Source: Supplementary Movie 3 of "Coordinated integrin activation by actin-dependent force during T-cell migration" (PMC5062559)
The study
The authors insert a FRET tension sensor (mTFP1 and mVenus joined by an elastic linker) into the cytoplasmic tail of an LFA-1 integrin subunit and image it live by TIRF in human Jurkat T cells, to measure tension across single integrin subunits.

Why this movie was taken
It compares sensor versions and surfaces. Labels give the β2 sensor and coating: "b2-TS5 on ICAM-1" in the first usable frame, "b2-TS8 on ICAM-1" in the last. TS5 lies within the β2 tail. TS8 is not defined in the text; it is probably the C-terminal control, designed not to sense force. The text also cites fibronectin and anti-CD43 surfaces for this movie; the caption names only ICAM-1. Colour is FRET ratio on an inverted heat map: blue, higher FRET (lower tension); yellow to red, lower FRET (higher tension). Black is masked background. One frame per 15 s; clips appear to be shown in turn, so the printed clock may restart. Scale bar 5 µm; magnification differs between clips.

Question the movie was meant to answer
Does the FRET signal differ between sensor versions and surfaces, and how is it distributed over a migrating cell through time?

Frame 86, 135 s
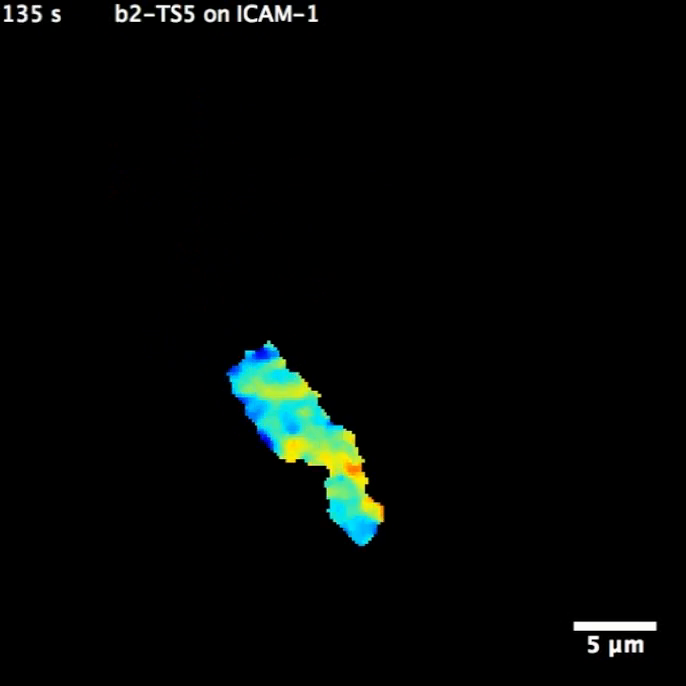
The Jurkat T cell crawls by gripping ICAM-1 with LFA-1, an αLβ2 integrin. In other work, talin and kindlin bind neighbouring sites on the β2 tail (PMC9564206), and actin in Jurkat cells on ICAM-1 flows rearward from the front at about 17 nm/s, with LFA-1 alignment depending on actin polymerisation more than on myosin II (PMC5725580). A ligand-bound integrin resists that flow, so force crosses its tail and should help hold LFA-1 in its extended, high-affinity form. TS5 places an elastic linker in that load path: pulling separates mTFP1 from mVenus and FRET falls. The experiment asks where and when β2 carries load, and whether TS8, probably the unloaded control, lacks that pattern.

The contact shrank from about 140 to under 40 µm² over the first 120 s and has now turned to lengthening. Within the last 15 s the cell put about 6–7 µm of new, narrow contact down ahead while its broad rear drew in about 3 µm, leaving a 14 µm contact with a waist. FRET is lowest at that waist and along one side of the new front lobe, consistent with higher average β2 tension there, and highest at the rear rim and one flank. Each pixel averages loaded and unloaded integrins, and dim margins give noisy ratios, so tension remains provisional until the pattern persists and the control differs.

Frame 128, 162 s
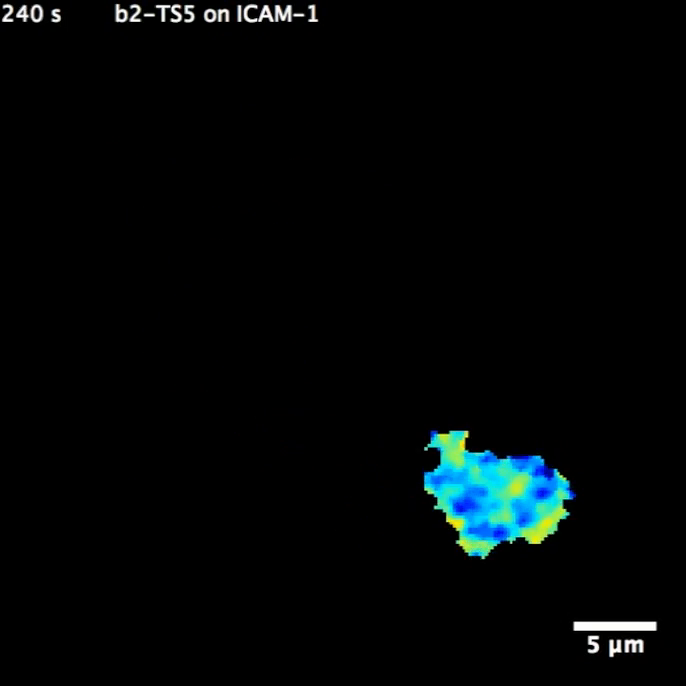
The T cell keeps crawling over its narrow front lobe. The lobe first widened, sent out a small process by 165 s, and then gained about 7 µm of contact within 15 s, stretching the footprint to about 19 µm. Actin polymerisation probably drove this, though TIRF cannot tell new growth from an already extended lamellipod settling onto ICAM-1. The front crept about 2 µm further by 195 s and then stalled while the rear withdrew, tapering at 210 s and leaving a compact contact about 10 µm across with a short stub by 240 s; myosin II contraction and LFA-1 release are the likely cause.

From 135 to 165 s, low FRET lay along the side of the lobe and its base where the new front emerged, consistent with β2 load preceding advance. As the cell spread, that zone broke into changing patches and average FRET rose, most clearly at 210 s, suggesting lower average tension, perhaps from unloaded integrins in the new contact. Only the early zone persists across frames; the later patches could be ratio noise.

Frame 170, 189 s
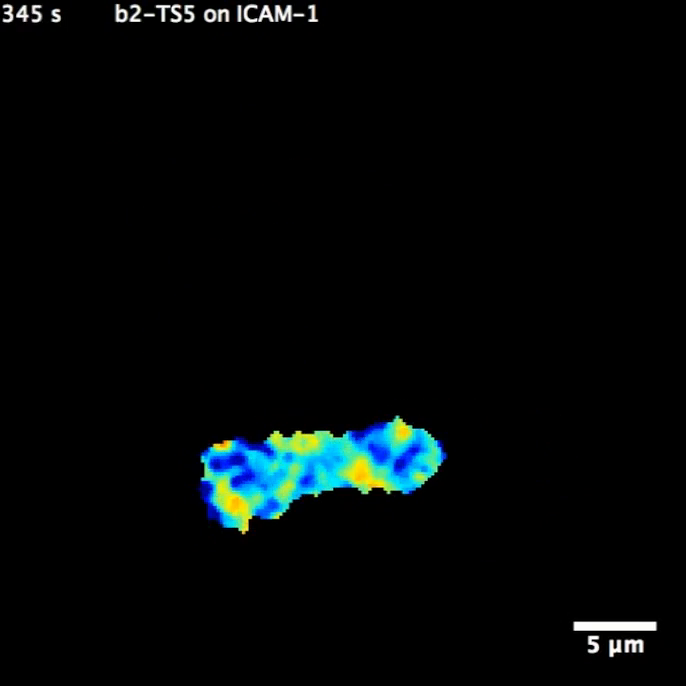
The T cell reverses: it runs through a second crawling cycle, but back toward the side it came from, so its former rear becomes the front. The compact contact first re-spreads to about 14 µm by 270 s. The old rear side then sends out a narrow process at 285 s. By 315 s this has become a lobe joined by a waist to the old body, across a 25 µm footprint. The process looks about 9 µm shorter at 300 s, but its outline there ends in an unnaturally straight cut about 3 µm wide, so part of the lobe may already have been down, and only the 285–315 s span dates the advance safely. By 345 s most of the old contact is gone and the new front has slipped back about 3 µm. Probably actin-driven spreading onto ICAM-1 came first, then myosin II contraction with release of LFA-1 from the old front, the new lobe serving as anchor.

Low FRET again marks the process and its base at 285 and 300 s, which fits β2 load preceding advance if the lobe was still forming. The lobe also keeps low-FRET patches at 315 s while the old body reads higher, which weakens my suggestion that fresh contact is mostly unloaded. Very high FRET borders these areas, however, and the lobe's ratio varies nearly twice as much as the old body's, so dim, noisy regions remain a rival explanation.

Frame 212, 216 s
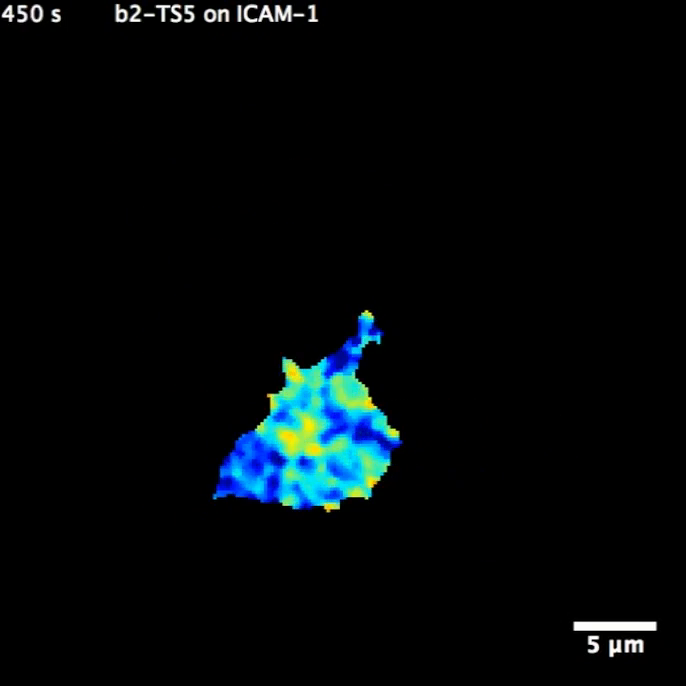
The T cell stops translocating along its old axis and probes a new direction, nearly perpendicular to it. One end stays anchored while the trailing end sends out a thin process by 375 s, adding about 3 µm; it persists at 390 s but is gone by 405 s, leaving a rounder contact. The process may be a protrusion that failed to anchor, or membrane briefly touching ICAM-1. At 420 s spikes appear on one flank, by 435 s a process roughly 4 µm long stands there, and by 450 s it has branched while the margin beside it has advanced some 2–3 µm since 405 s, probably by local actin polymerisation as the polarity axis shifts.

The flank shows the lowest FRET of this interval at 420 s, just before it protrudes, and low FRET still fills the base of the process at 435 s, which again fits β2 load preceding advance. But that process reads mostly high by 450 s, as the earlier one did at 375 s, so my link between low FRET and processes is not general. The low signal lasts only two frames, at a noise-prone edge, while interior patches keep reshuffling, so a stable tension map is not established.

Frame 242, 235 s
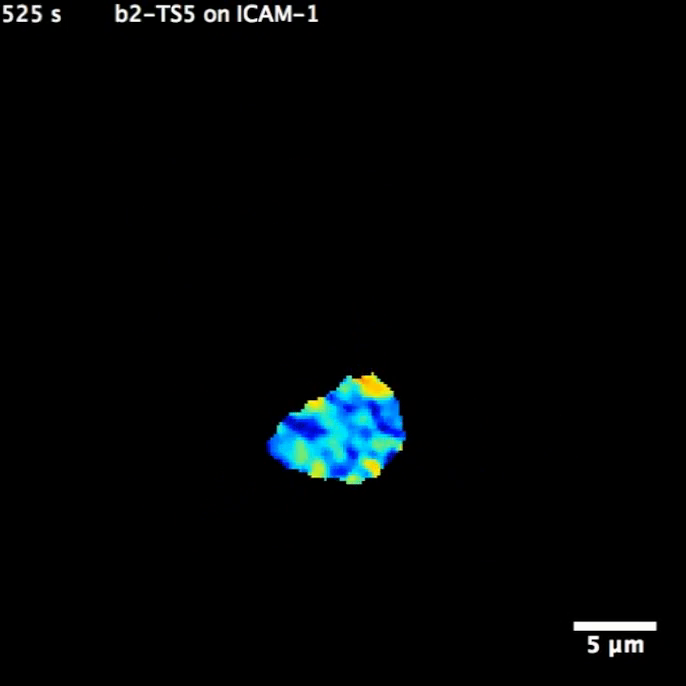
The T cell abandons its sideways probe and pulls its adhesion in, so the polarity shift I suggested has not become migration. The branched process is lost from the contact by 465 s, a similar one appears at the same site by 480 s, and that one shortens over the next 45 s and is gone by 525 s. Meanwhile the pointed corner withdraws about 3 µm, at 465 s leaving a speck near its old tip, possibly a last attachment. The opposite flank barely moves, so the contact shrinks toward it to about 8 by 7 µm. Myosin II contraction with LFA-1 release there probably drives this, though TIRF would also lose membrane that simply lifted off.

The process reads high FRET at 450 s but low along much of its length at 480 s, and a low patch marks its former base at 525 s. Low FRET therefore also accompanies retraction, weakening my idea that it predicts advance: β2 load may instead reflect pulling on remaining anchors, or edge noise.

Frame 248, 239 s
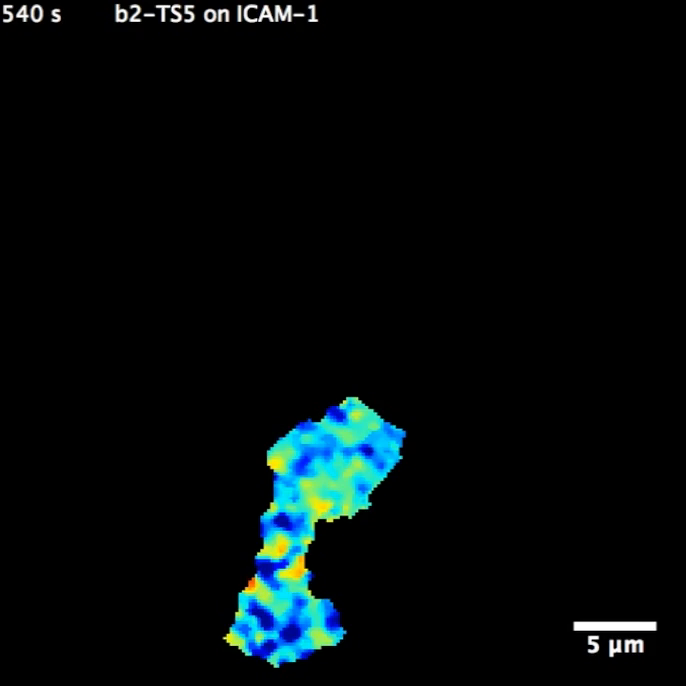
The T cell breaks out of its compact state and throws a new adhesive front onto ICAM-1, about 11 µm beyond its old edge within 15 s. The contact becomes a 17 µm dumbbell: the old body, a 3 µm neck and a fanned lobe about 7 µm wide, while the opposite edge withdraws about 1.4 µm. As after 240 s, compaction came before spreading, so the retraction was probably a pause before renewed polarisation. An average of 0.7 µm/s is fast for actin polymerisation at a T cell front, so I favour a lobe extended above the glass settling and binding through LFA-1.

No process or broad low-FRET zone marked the site at 525 s, only small edge patches, weakening the idea that β2 load precedes advance. The strongest low patch lay on the edge that then withdrew. FRET now falls modestly across the old body, possibly as its anchors resist the pull, but the neck alternates between extremes, as thin, dim or moving membrane would.

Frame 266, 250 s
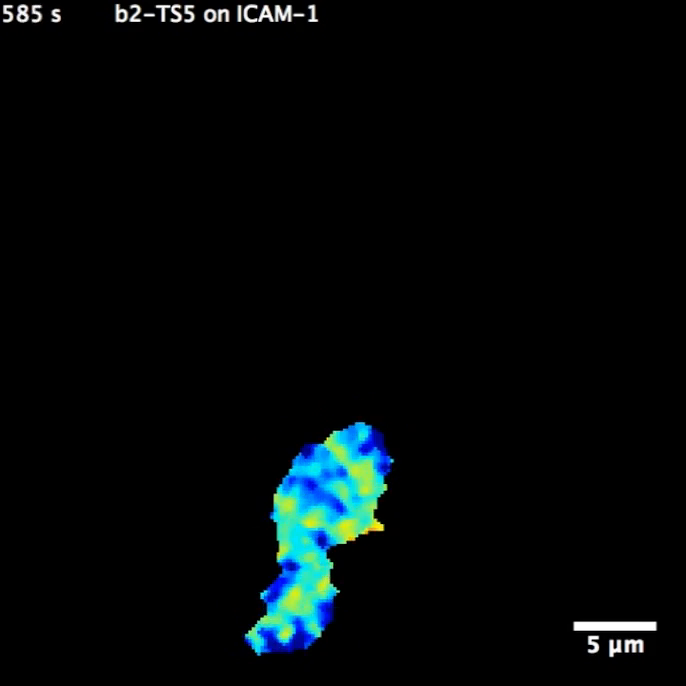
The T cell follows its burst with slow consolidation: the new front holds most of its length but loses width, while the old body creeps after it. The lobe narrows from about 7 to 5 µm, mostly by 555 s, as poorly anchored margins probably lift off or retract. The rear then draws in about 1.5 µm by 585 s, and the body contact extends roughly 2 µm into the neck, shortening the dumbbell. Myosin II contraction against anchors at both ends would explain this, but unlike after the 315 s burst, the rear has not detached.

The neck's extreme ratios fade as it broadens, supporting my view that they were mostly noise. A low-FRET patch marks the rear edge at 555 s before it withdraws, and a low-FRET spike, perhaps a retraction fibre, remains at 585 s; both fit load on trailing LFA-1, but each is brief and at an edge. More persistently, the lobe keeps high-FRET patches throughout, restoring some support for fresh contact being less loaded, unless its dim signal skews the ratio.

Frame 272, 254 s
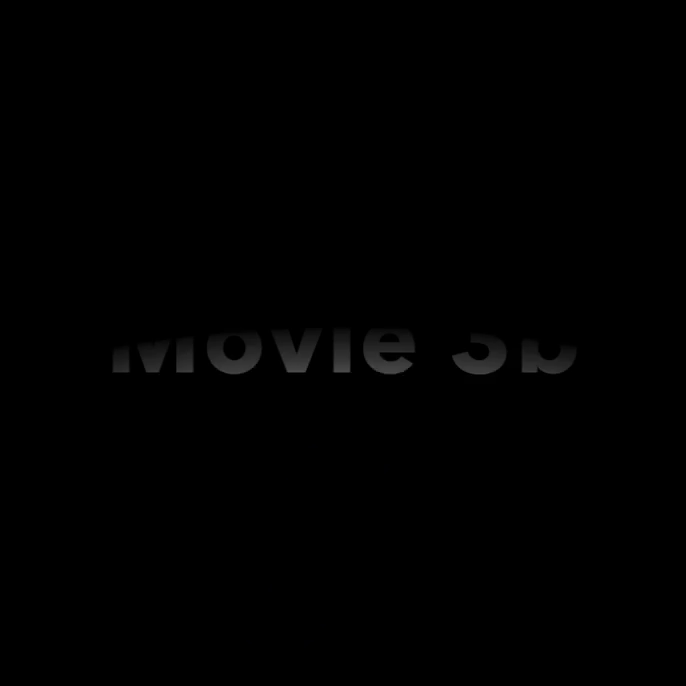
The T cell's crawl is not resolved here: a title card for the next clip replaces it, so the cell's disappearance is a cut, not detachment from ICAM-1. At 585 s, its last view, the cell was still attached at both the new lobe and the old body, which leaves open whether myosin II contraction would have freed the rear as it did after the 315 s burst.

Over this clip, the TS5 cell repeatedly alternated compaction with sudden spreading, but its low-FRET patches mostly reshuffled between frames and tracked neither advance nor retraction consistently. A tension map for β2 is therefore still unproven. The next clip, "Movie 3b", probably shows another sensor or surface. If it is TS8 and that sensor carries no load, a crawling cell with similar patchiness would point to ratio noise, whereas uniformly higher FRET would support real β2 load in TS5, provided the linker's position does not itself shift baseline FRET.

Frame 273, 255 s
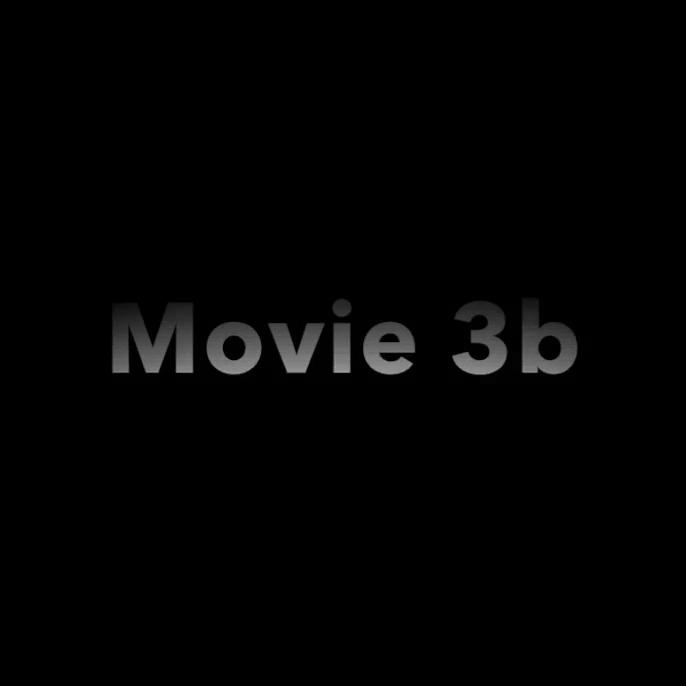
No T cell is in view: the title card for Movie 3b is still fading in, so this interval adds nothing about adhesion, crawling or β2 tension. The TS5 cell's state remains as last seen at 585 s, attached to ICAM-1 at both its new lobe and its old body, and whether its rear later let go is unknown.

The next cell will be a different one, so its shape and speed cannot be read as a continuation of this crawl. The fairest comparison will be between similar states, such as a spread or elongated contact on ICAM-1, and between cell interiors rather than thin, dim edges, because the TS5 ratio varied most at those edges. With one cell per condition, any difference in average FRET could also reflect cell-to-cell variation rather than load on the β2 tail.

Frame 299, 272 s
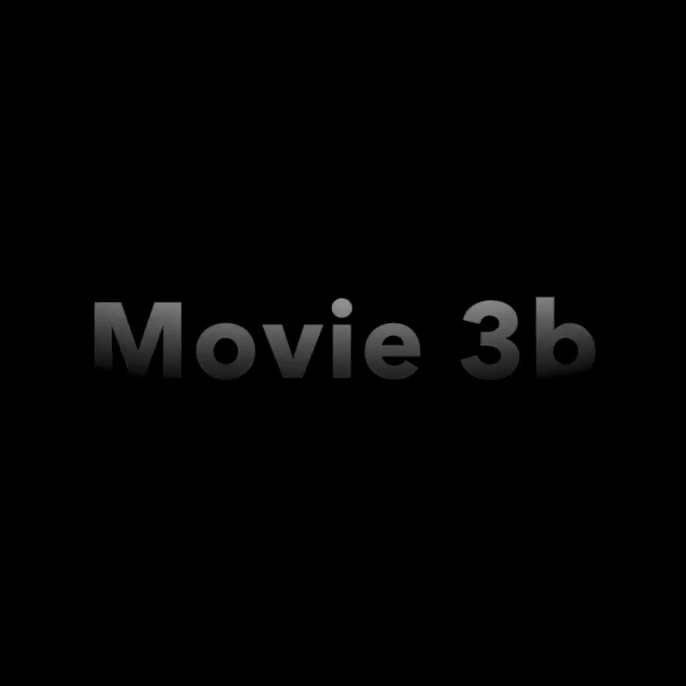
No T cell is visible while the Movie 3b title shows and begins to fade, so nothing here bears on adhesion, crawling or β2 load, and the TS5 cell's last known state is unchanged.

The coming clip can test one specific point from the first. In the TS5 cell, the lowest and highest FRET sat mainly at thin edges, necks and processes and reshuffled within 15 s. Talin-linked LFA-1 clusters that really carry force could also turn over that fast, so quick reshuffling alone does not prove noise. If the next sensor is TS8, placed probably where actin cannot stretch it, its cell should still show any patchiness caused by dim, moving membrane, but should lose patches caused by pulling on β2. The sensor and coating remain unknown until the clip's label appears.

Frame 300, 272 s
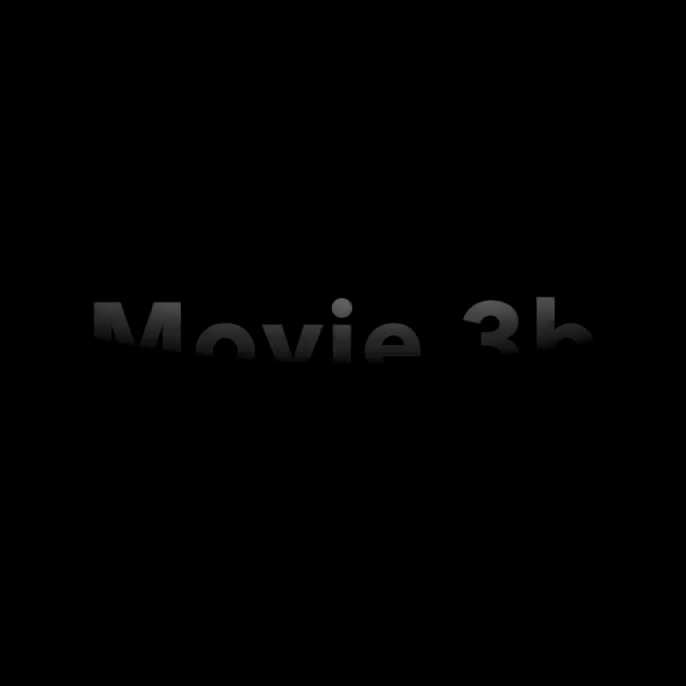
No T cell is visible as the Movie 3b title finishes fading, so this interval says nothing about LFA-1 adhesion, crawling or β2 load. The TS5 cell's last known state, attached at both its new lobe and its old body, is unchanged, and the next clip's sensor and surface are still unidentified.

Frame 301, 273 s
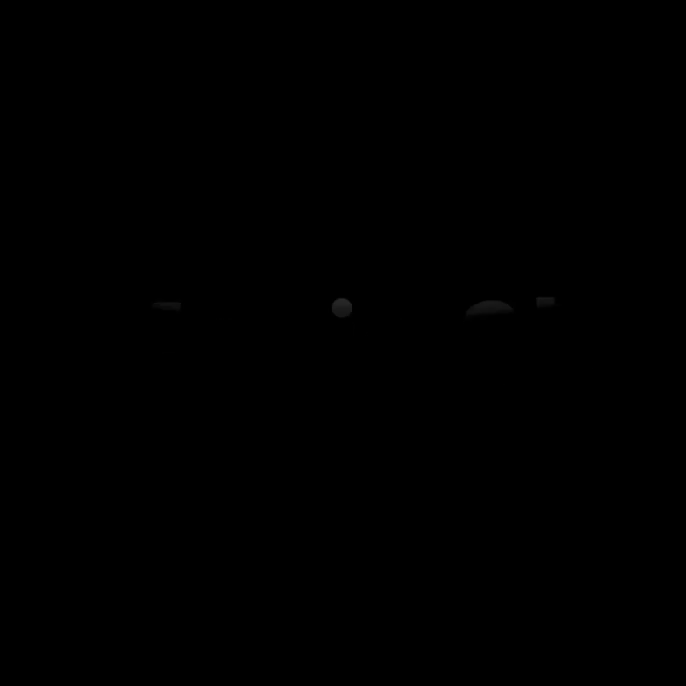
No T cell is in view, because only the last remnants of the fading Movie 3b title remain, so this interval gives no evidence about LFA-1 adhesion, crawling or β2 load. The TS5 cell was last seen attached at both its new lobe and its old body, and the sensor and coating in the next clip are still unidentified.

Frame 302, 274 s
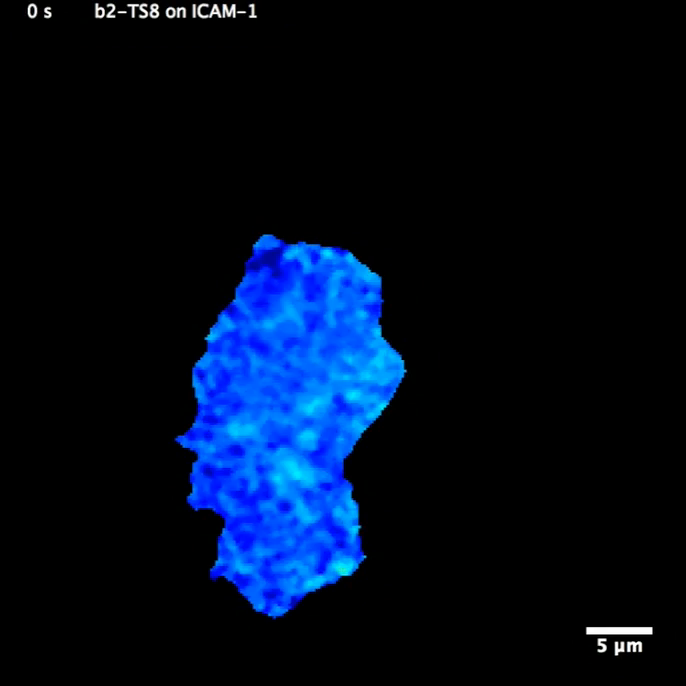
A new Jurkat T cell, carrying TS8 on β2, is broadly spread on ICAM-1, so LFA-1 is probably engaged and linked to actin as in the TS5 cell. Its contact is about 29 µm long and up to roughly 16 µm across, with short spikes along one flank, but a single frame cannot show whether it is crawling.

FRET is high almost everywhere, with none of the low-FRET patches seen with TS5. That is the pattern expected if TS8 sits at the β2 C-terminus, outside the load path, so pulling on the tail does not stretch its linker. The spikes and margins average the same as the interior but vary about 1.4 times as much from place to place, close to the excess seen at TS5's margins. Edges therefore seem noisier even when the sensor carries no load, so TS5's edge extremes remain doubtful; what differs is that TS5 varied more everywhere, which could be load or simply a smaller, dimmer cell. Mild mottling, slightly lower in FRET at the centre and one flank, probably shows the variation present without load.

Linker position, expression level or cell-to-cell differences could also raise FRET, so persistence through movement is the next test.

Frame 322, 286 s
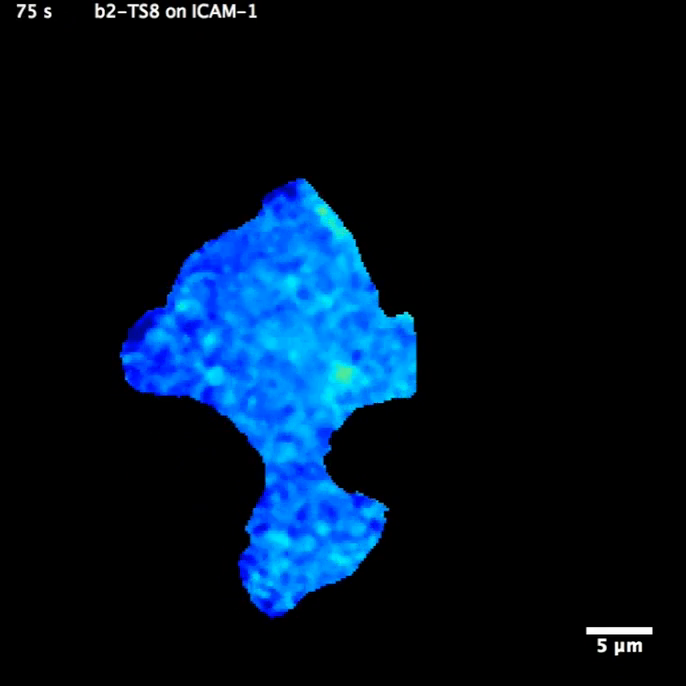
The TS8 cell polarises away from a fixed rear lobe, and its FRET stays spatially even during movement. In the first 15 s it puts a side lobe about 4–5 µm onto ICAM-1 and widens its opposite flank, most of which pulls back by 30 s. The side lobe then gains contact ahead and loses it behind, so its tip moves about 8 µm toward the front, and the front itself advances about 4 µm by 75 s. The waist narrows from about 11 to 4–5 µm and the rear tip stays put. Smooth concave edges between the lobes suggest a cortex pulled taut by myosin II between LFA-1 anchors, though TIRF would also lose membrane that lifted off. The flat edge of one flank is the image boundary, hiding part of the cell.

The tightening neck reads like the rest of the contact, with neither extreme FRET nor a low-FRET band, as expected for an unloaded sensor; it is still wider than TS5's neck, so it tests edge noise only weakly. The constant level is less informative: the same clip shown without photobleaching correction in the paper's Movie 7 drifts to lower FRET over the whole contact by 75 s, so correction sets the average and only the evenness is independent evidence. The control is not perfectly flat: the side lobe stays highest, the centre and opposite flank slightly lower, and small lower-FRET spots come and go from 45 s.

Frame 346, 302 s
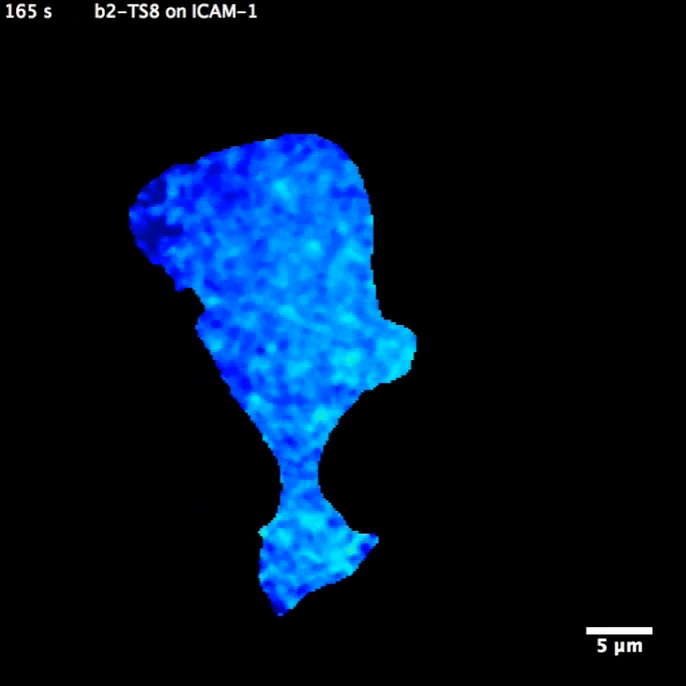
The TS8 cell turns a multi-lobed front into one broad leading edge while its rear lobe stays anchored. A narrow process extends about 2–3 µm by 105 s and then nearly stalls, and membrane on both sides catches up until the front is rounded at 165 s. The side lobe meanwhile fills in forward and withdraws behind, so its tip shifts about 10 µm toward the front, mostly by 135 s. Actin polymerisation ahead and LFA-1 release behind probably drive this. The neck thins from about 4.5 to under 3 µm and the rear lobe narrows, but its tip does not move, consistent with myosin II pulling against a persistent anchor.

FRET stays high even in the stretched neck, as expected for an unloaded control. The highest values follow the fresh side of the front, however, making a lasting gradient. If TS8 truly senses no force, high FRET in TS5's new lobes need not mean unloaded integrin; crowding between sensors or background signal could produce it too.

